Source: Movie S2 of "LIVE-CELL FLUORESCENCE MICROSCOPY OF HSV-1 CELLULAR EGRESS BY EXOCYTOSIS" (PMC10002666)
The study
The authors built herpes simplex virus 1 (HSV-1) strains carrying a pH-sensitive reporter, to watch virus particles leave living cells and to compare viruses and cell types.

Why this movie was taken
It shows PK15 cells (pig kidney epithelial line) infected with HSV-1 IH02, at 6–7 h post-infection. Green is gM-pHluorin, a viral membrane protein tagged so that it is dim in acidic vesicles and bright at the neutral pH outside the cell. Magenta is mRFP-VP26, a capsid tag that is not pH-sensitive; overlap looks white. Single merged panel, TIRF imaging, which favours signal near the adherent cell surface. The time course is given as 3:56 min:sec; about 438 distinct frames suggests roughly 0.5 s each (inferred), with frames repeated in the file. No clock is printed. Scale bar probably 10 µm, as in the matching figure.

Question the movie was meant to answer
When and where do green and magenta spots appear, move or change brightness across the cell, and which spots carry one or both colours?

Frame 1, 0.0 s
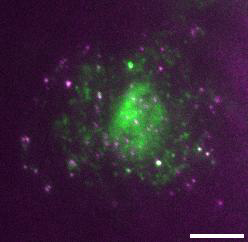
This is a PK15 cell making HSV-1. In work on herpesviruses generally, capsids assemble in the nucleus, reach the cytoplasm, and bud into trans-Golgi or endosomal membranes carrying glycoproteins such as gM. The resulting vesicle, with an enveloped virion inside, then travels to the plasma membrane and fuses, releasing the particle. mRFP-VP26 marks capsids at any pH, whereas gM-pHluorin, if it faces an acidic vesicle lumen, should brighten abruptly when fusion opens that lumen to neutral medium. The movie therefore tests where and when capsid-bearing particles gain gM signal.

At 6–7 h the cell already holds many particles near its adherent surface. gM is concentrated in a broad central patch about 10 by 14 µm, perhaps nuclear-envelope or Golgi-related membrane with a near-neutral lumen, or basal plasma membrane; one frame cannot decide. Spots with both markers lie over the patch, beside it and toward the cell edge, consistent with virions already exposed to neutral pH. Capsid-dominated spots, mostly peripheral, could be unenveloped capsids or virions in acidic vesicles. A compact spot beyond one end of the patch is mainly gM, perhaps a capsid-free particle or membrane carrier. Fusion itself has yet to be seen.

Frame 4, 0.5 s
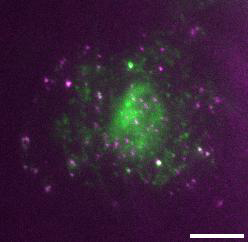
Most virus particles near the adherent surface are stationary over this half second, and no fusion is evident. Microtubule motors in other cells commonly carry cargo at about 1 µm/s, which would shift a particle by roughly half a micrometre here, yet the bright two-marker particle beside the central patch, the capsid-dominated peripheral particles and the gM-rich, capsid-poor spot move by little more than 0.1 µm at most. The two-marker particles are probably already outside and trapped between cell and glass, while stationary capsid-dominated ones may be held in cortical actin or docked in acidic vesicles.

One faint capsid spot to one side of the patch looks stronger in mRFP-VP26, with a smaller rise in gM. Because the capsid tag ignores pH, this suggests a particle briefly nearer the membrane rather than a fusion, but a single frame could be flicker. The patch loses about a tenth of its gM signal, and gM dims across the cell as a whole while mRFP-VP26 holds. So sudden and general a loss fits pHluorin's response to the start of illumination better than acidification of any one compartment.

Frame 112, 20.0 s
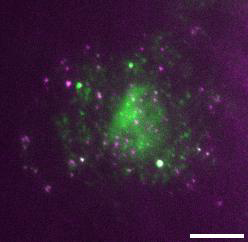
The cell now gives the first good candidates for virion release: spots gain gM at separate sites, each in a single step of about half a second. The earliest, at the patch margin, appears at 6.5 s in both markers with no capsid seen before it, and is still there at 20.0 s. On another side, a faint capsid spot brightens in both markers at 15.7 s and stays, as a virion trapped after fusion would. Its mRFP-VP26 more than doubles in the same step, which pH alone cannot explain, so the virion probably also moves nearer the glass; in pseudorabies virus, particles jerk by about 0.1 µm just after fusion (PMC4256261).

At 17.8 s strong gM appears beside the bright peripheral capsid spot, where a faint capsid-like signal had been present since about 11 s. Here gM rises far more than mRFP-VP26, the signature expected of a docked vesicle losing its acidity.

The large particle beside the patch swells between 11 and 13 s, with total gM up by about a third and mRFP-VP26 by about half, so a second virion probably opened at the same site. A capsid-poor gM spot lights up at 7.6 s, halves within 10 s and stays compact, perhaps a capsid-free particle.

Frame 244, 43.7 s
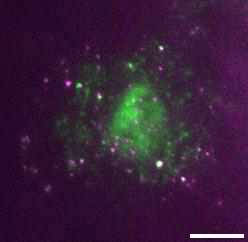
The cell keeps releasing particles one at a time, and several sites show the order expected for exocytosis: capsid first, gM second. Beside the patch, a capsid-rich particle doubles its gM in place in a single step at 25.4 s, with little change in mRFP-VP26, as neutralization of a docked vesicle predicts. Farther out, a faint capsid visible since at least 20.0 s becomes a bright two-marker spot at 39.4 s, shifting about 0.3 µm as mRFP-VP26 more than triples. Neutralization cannot brighten that tag, so this virion probably also came closer to the glass, or another arrived at its site. Spots at the patch margin at 35.1 s and toward the cell edge at 41.6 s likewise step up in both markers, and both last through 43.7 s.

Earlier gM signals fade over tens of seconds: one two-marker particle becomes capsid-dominated without leaving, the gM-rich spots dim, and the large particle loses about a fifth of its total gM while keeping its mRFP-VP26. Free gM spreads into the membrane within seconds in pseudorabies-infected cells (PMC4959669), whereas a slow decay after HSV-1 exocytosis was attributed to photobleaching (PMC11406995). Bleaching therefore fits best, though reacidification cannot be excluded.

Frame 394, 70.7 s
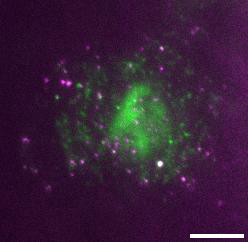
Capsids keep reaching the membrane, and their gM is not always exposed strongly. Beside the bright peripheral capsid spot, a second capsid is faint from about 52 s, then jumps to a bright spot at 63.7 s, about half a micrometre from its earlier place. mRFP-VP26 rises nearly fourfold in that one step and gM only weakly. A sudden hop toward the glass, in an acidic vesicle or still unenveloped, fits; fusion of a gM-poor virion cannot be excluded.

Two weaker spots gain both markers in single steps, at the patch margin at 44.8 s and beyond one end of the patch at 46.4 s, and both remain, so they are further release candidates. gM-rich spots with little capsid also appear, one over the patch at 49.7 s and one near the cell edge in two steps at 49 and 56 s. They stay compact while dimming, so they may be capsid-free particles, and a gM flash alone does not prove virion release.

Peripheral two-marker particles become capsid-dominated in place and the older gM-rich spots keep dimming, while the large particle is too bright in the image to show its loss. The central patch as a whole keeps its gM signal but resolves into brighter bands, perhaps as its membrane shifts relative to the glass.

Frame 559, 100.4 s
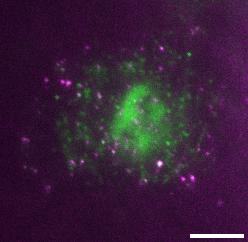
The cell keeps delivering capsids and exposing gM at neutral pH, often at different sites. Near the cell edge, beside an existing capsid-rich particle, a capsid appears within one frame at 76.7 s, waits about 14 s, then doubles its mRFP-VP26 at 90.7 s with a shift of about 0.2 µm. gM rises modestly at the second step, so this may be a weakly labelled virion opening after a pause at the membrane, or simply a capsid coming nearer the glass.

On the opposite side of the cell, a compact gM spot appears at 84.8 s with no clear capsid and loses half its signal in about 20 s without moving. Free gM released by a carrier spreads out within seconds in pseudorabies-infected cells (PMC4959669), so a capsid-free particle that bleaches in place is more likely. Another gM-rich spot beside the patch brightens at 72.4 s and then fades.

On the side of the patch away from that edge pair, a faint capsid present since before 70.7 s becomes a brighter two-marker spot at 99.4 s, a possible virion release that needs to persist.

A peripheral two-marker particle becomes more capsid-dominated, and the large particle now visibly loses gM but little mRFP-VP26, as pHluorin bleaching would produce.

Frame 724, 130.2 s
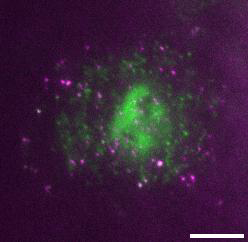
The cell probably releases two more virions, far apart, one at its edge at 111.8 s and one beyond the central patch at 113.4 s, close to an older two-marker spot. Each brightens in gM and mRFP-VP26 within the same half second and stays in place through 130.2 s, as expected of virions trapped against the glass. The edge site was not empty: a faint spot carrying both markers had been sitting there throughout this interval before its sudden rise, so that particle probably waited slightly deeper and then fused and moved nearer the glass. At the other site only weak capsid signal precedes the step. Released virions drifting in beneath the cell would be hard to exclude.

Capsid delivery continues separately: a capsid appears on the opposite side of the patch at 122 s and stays gM-poor. Another appears beside a persistent gM spot at about 125 s but is gone by 130.2 s, so overlap need not mean one virion.

The capsid-poor gM spot seen earlier fades further, and the large particle grows more capsid-dominated, its gM falling much faster than its mRFP-VP26. Bleaching of exposed pHluorin is the simplest reading.

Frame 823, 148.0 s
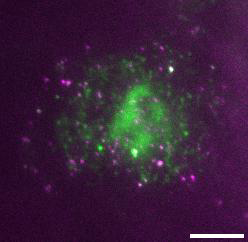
The cell opens virus-bearing vesicles at separate sites, and one site now shows the sequence in stages. On the outer side of the patch, a waiting capsid-dominated particle shifts by about half a micrometre and gains gM at 132-133 s. At 135.0 s the same spot abruptly doubles in both markers and stays put. A short move and fusion followed by movement toward the glass fits, although a second virion opening there would look the same. At the patch margin, a faint capsid present since the start of the interval becomes gM-bright in one frame at 146.3 s, its mRFP-VP26 strengthens over the next second, and the spot holds through 148.0 s, so a waiting virion probably fused.

A strong gM spot with no detectable capsid appears in two quick steps at 130.7 and 131.8 s and stays compact for more than 15 s while slowly dimming. Glycoprotein carriers release gM that spreads rapidly in the membrane, whereas capsid-free light particles remain punctate (PMC4959669), so this favours a light particle.

Capsid delivery continues: a gM-poor capsid spot appears beside the patch at 139 s and persists, while a weak two-marker particle appears within one frame near the cell edge at 136.1 s.

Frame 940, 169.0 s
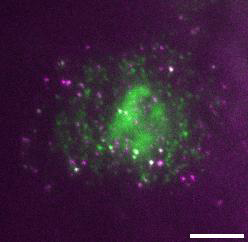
The cell releases virions at several sites in quick succession: four bright two-marker spots light up between 157 and 164 s. Each site already held a faint capsid-bearing particle for 20 s or more. They brighten beside the large capsid-dominated particle at 157.7 s, at the patch margin at 159.8 s, on the patch edge at 161.5 s and toward the cell edge at 163.6 s. In every case mRFP-VP26 rises together with gM within about half a second, so fusion probably coincides with movement toward the glass. All stay put, as trapped virions would. The particle that flashed at the patch margin persists and resolves into two close spots, perhaps two virions at one site.

At 151.7 s another capsid gains gM about half a micrometre from an earlier gM-rich flash near the bright peripheral capsids, so neighbouring positions can be used more than once. Two further spots light up at about 168 s, over the patch and beside the capsid-poor gM spot, and need to persist.

Four openings in six seconds need not mean coordination; chance could cluster independent events this closely. The capsid-poor spot fades in place without spreading, which bleaching of a stable capsid-free particle would explain.

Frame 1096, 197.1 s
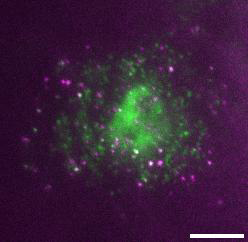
The cell continues scattered release. The clearest event is well to one side of the patch, where a capsid-bearing particle brightens in gM nearly threefold and in mRFP-VP26 by about two thirds at 176.0 s and then stays put. That particle cannot be assumed to be unreleased, because the same site had already gained both markers at 99.4 s and its gM had since declined. A second virion opening there, or the first moving nearer the glass, fits as well as a held virion finally fusing.

Of the two unconfirmed spots from about 168 s, the one over the patch lasts only about 1 s. The one beside the capsid-poor gM spot loses about a third of its gM within 8 s, but a weaker signal then persists, so a particle may have stayed.

A gM spot with little capsid appears near the opposite edge at 176.6 s and halves in about 16 s without spreading. That is slow for gM released freely into the membrane and fits a bleaching capsid-free particle. Farther out, a weak spot carrying both markers appears at 172.3 s and persists.

Capsids visit too: near the edge two appear for only a few seconds at 186-190 s, whereas one weaker in gM settles from about 180 s. Older two-marker particles keep losing gM faster than capsid signal.

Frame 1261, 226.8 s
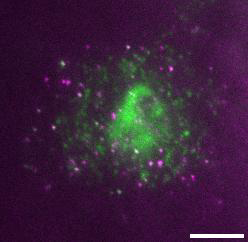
The cell continues scattered release, probably opening four or five vesicles at separate sites. Two spots light up on the same side of the patch, the outer one at 199.3 s in both markers and the inner one at 200.9 s, at first richer in gM; both persist while gM weakens. On another side, a spot appears at 203.0 s, initially gM-rich, and pales as gM fades faster than capsid. Toward the cell edge, a weak two-marker particle triples its gM and more than doubles its mRFP-VP26 at 207.4 s and stays bright, as a waiting virion would if it fused and moved nearer the glass, although a second arrival at the site is possible. A smaller gM-rich spot appears at 209.5 s and fades in place. At 225.7 s a capsid that had waited about 10 s gains gM and brightens in both markers, too late in the interval to show whether it persists.

At the patch margin, a gM-poor capsid appears by 206.8 s, fluctuates, strengthens and lies about 1.3 µm away 20 s later. If it is one particle, that net drift is far slower than typical motor runs, suggesting tethering or crowded cortex. One peripheral capsid fades in place, perhaps by leaving the TIRF zone or bleaching.

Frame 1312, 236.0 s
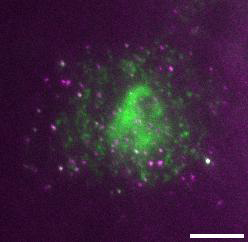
The cell is still opening virus-bearing vesicles as the movie ends, with a striking candidate near its edge. A capsid-bearing particle with weaker gM has waited there throughout this interval; in the last half second, by 236.0 s, the site abruptly becomes the brightest two-marker spot in the cell. The gM jump, more than threefold, fits fusion neutralizing an acidic lumen. mRFP-VP26 also more than doubles, which pH alone cannot explain, so the virion probably moved closer to the glass, or a second one arrived and fused at the same place. Only the final frame shows it.

On the opposite side, a two-marker spot brightens about fivefold at 233.8 s, where only a very faint signal in both markers had been present, and is still there at 236.0 s. This is another possible fusion of a particle that waited slightly deeper.

The gM-poor capsid at the patch margin peaks at about 228 s, loses roughly half its mRFP-VP26 within 2 s as it moves back by nearly a micrometre, and stays dim until the end without gaining gM. It probably moved slightly deeper into the cell, so reaching the membrane region does not commit a capsid to release; any tethering was temporary.

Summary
This PK15 cell releases HSV-1 as separate particles near its adherent surface. In the standard model, the virion reaches the plasma membrane inside an acidic vesicle, and fusion exposes gM-pHluorin to neutral medium while mRFP-VP26 reports the capsid throughout. About thirty sites step up in gM with a capsid present, each within about half a second, scattered around the central gM patch and toward the cell edge.

At 0 s many two-marker particles are already present. Most later events begin at a faint capsid that has waited for seconds to tens of seconds. At 17.8 and 25.4 s gM rises with little change in mRFP-VP26, the cleanest sign of vesicle neutralization. In most others, including 39.4, 111.8 and 157.7 s, mRFP-VP26 jumps with gM, so the virion probably also moves nearer the glass. Four events fall between 157 and 164 s, no tighter than chance would often produce. Some capsids strengthen with at most a weak gM rise, as at 63.7 and 76.7 s. After opening, most virions stay put, probably trapped against the glass, and their gM dims over tens of seconds while the capsid signal lasts longer. The last bright event, at 236.0 s, is seen in one frame only.

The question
Largely yes. Two-marker spots appear abruptly throughout the movie at separate sites, and most stay in place. Capsid first, then gM, shows best at 17.8 and 25.4 s; faint capsid, then both markers brighter, at 39.4, 157.7 and 163.6 s; both markers with no visible wait, at 6.5 and 136.1 s. gM spots without clear capsid appear at 7.6, 84.8 and 130.7-131.8 s and stay compact, as light particles do in pseudorabies-infected cells (PMC4959669). Capsids without strong gM arrive at 76.7 and 122 s; the second later opens at 132-135 s. The large particle beside the patch goes from two-marker at 43.7 s to capsid-dominated by 236.0 s.

That dimming means a capsid-dominated spot may be unenveloped, waiting in an acidic vesicle or already released, so a single frame cannot classify it. Image compression also leaks part of each marker into the other, so weak second signals are uncertain. The movie cannot prove extracellular location, or exclude particles drifting in beneath the cell.

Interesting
1. The capsid tag usually brightens in the same half second as gM, often two- to fourfold and with a shift of a few tenths of a micrometre, although it ignores pH. Fusion may let the virion drop toward the glass; in pseudorabies virus, particles jerk about 0.1 µm just after fusion (PMC4256261). Arrival of a second virion could look similar. The joint rise is well supported and exceeds leakage at most sites; its cause is not settled. Image faster, in two penetration depths.

2. Exposed gM loses half its signal in about 45 s (median of twenty spots), mRFP-VP26 in about 95 s. Photobleaching is the likely cause, as reported after HSV-1 exocytosis elsewhere (PMC11406995); the patch does not dim, perhaps because new gM keeps arriving. Vary the illumination, and add ammonium chloride to test for reacidification.

3. Sites near one another are used repeatedly. One spot gains gM at 99.4 s and again at 176.0 s, and the capsid that reached the bright peripheral capsid at 63.7 s still sits beside it at 236.0 s. This may mark preferred docking sites. Confidence is moderate for reuse, low for mechanism. Compare spacing with random placement, and image microtubule ends with the virus.

4. A gM-poor oval stands out in the central patch by 236.0 s, mainly because gM around it rises while the oval stays nearly level. Membrane carrying gM may be accumulating around an organelle. Add Golgi and nuclear-envelope markers.

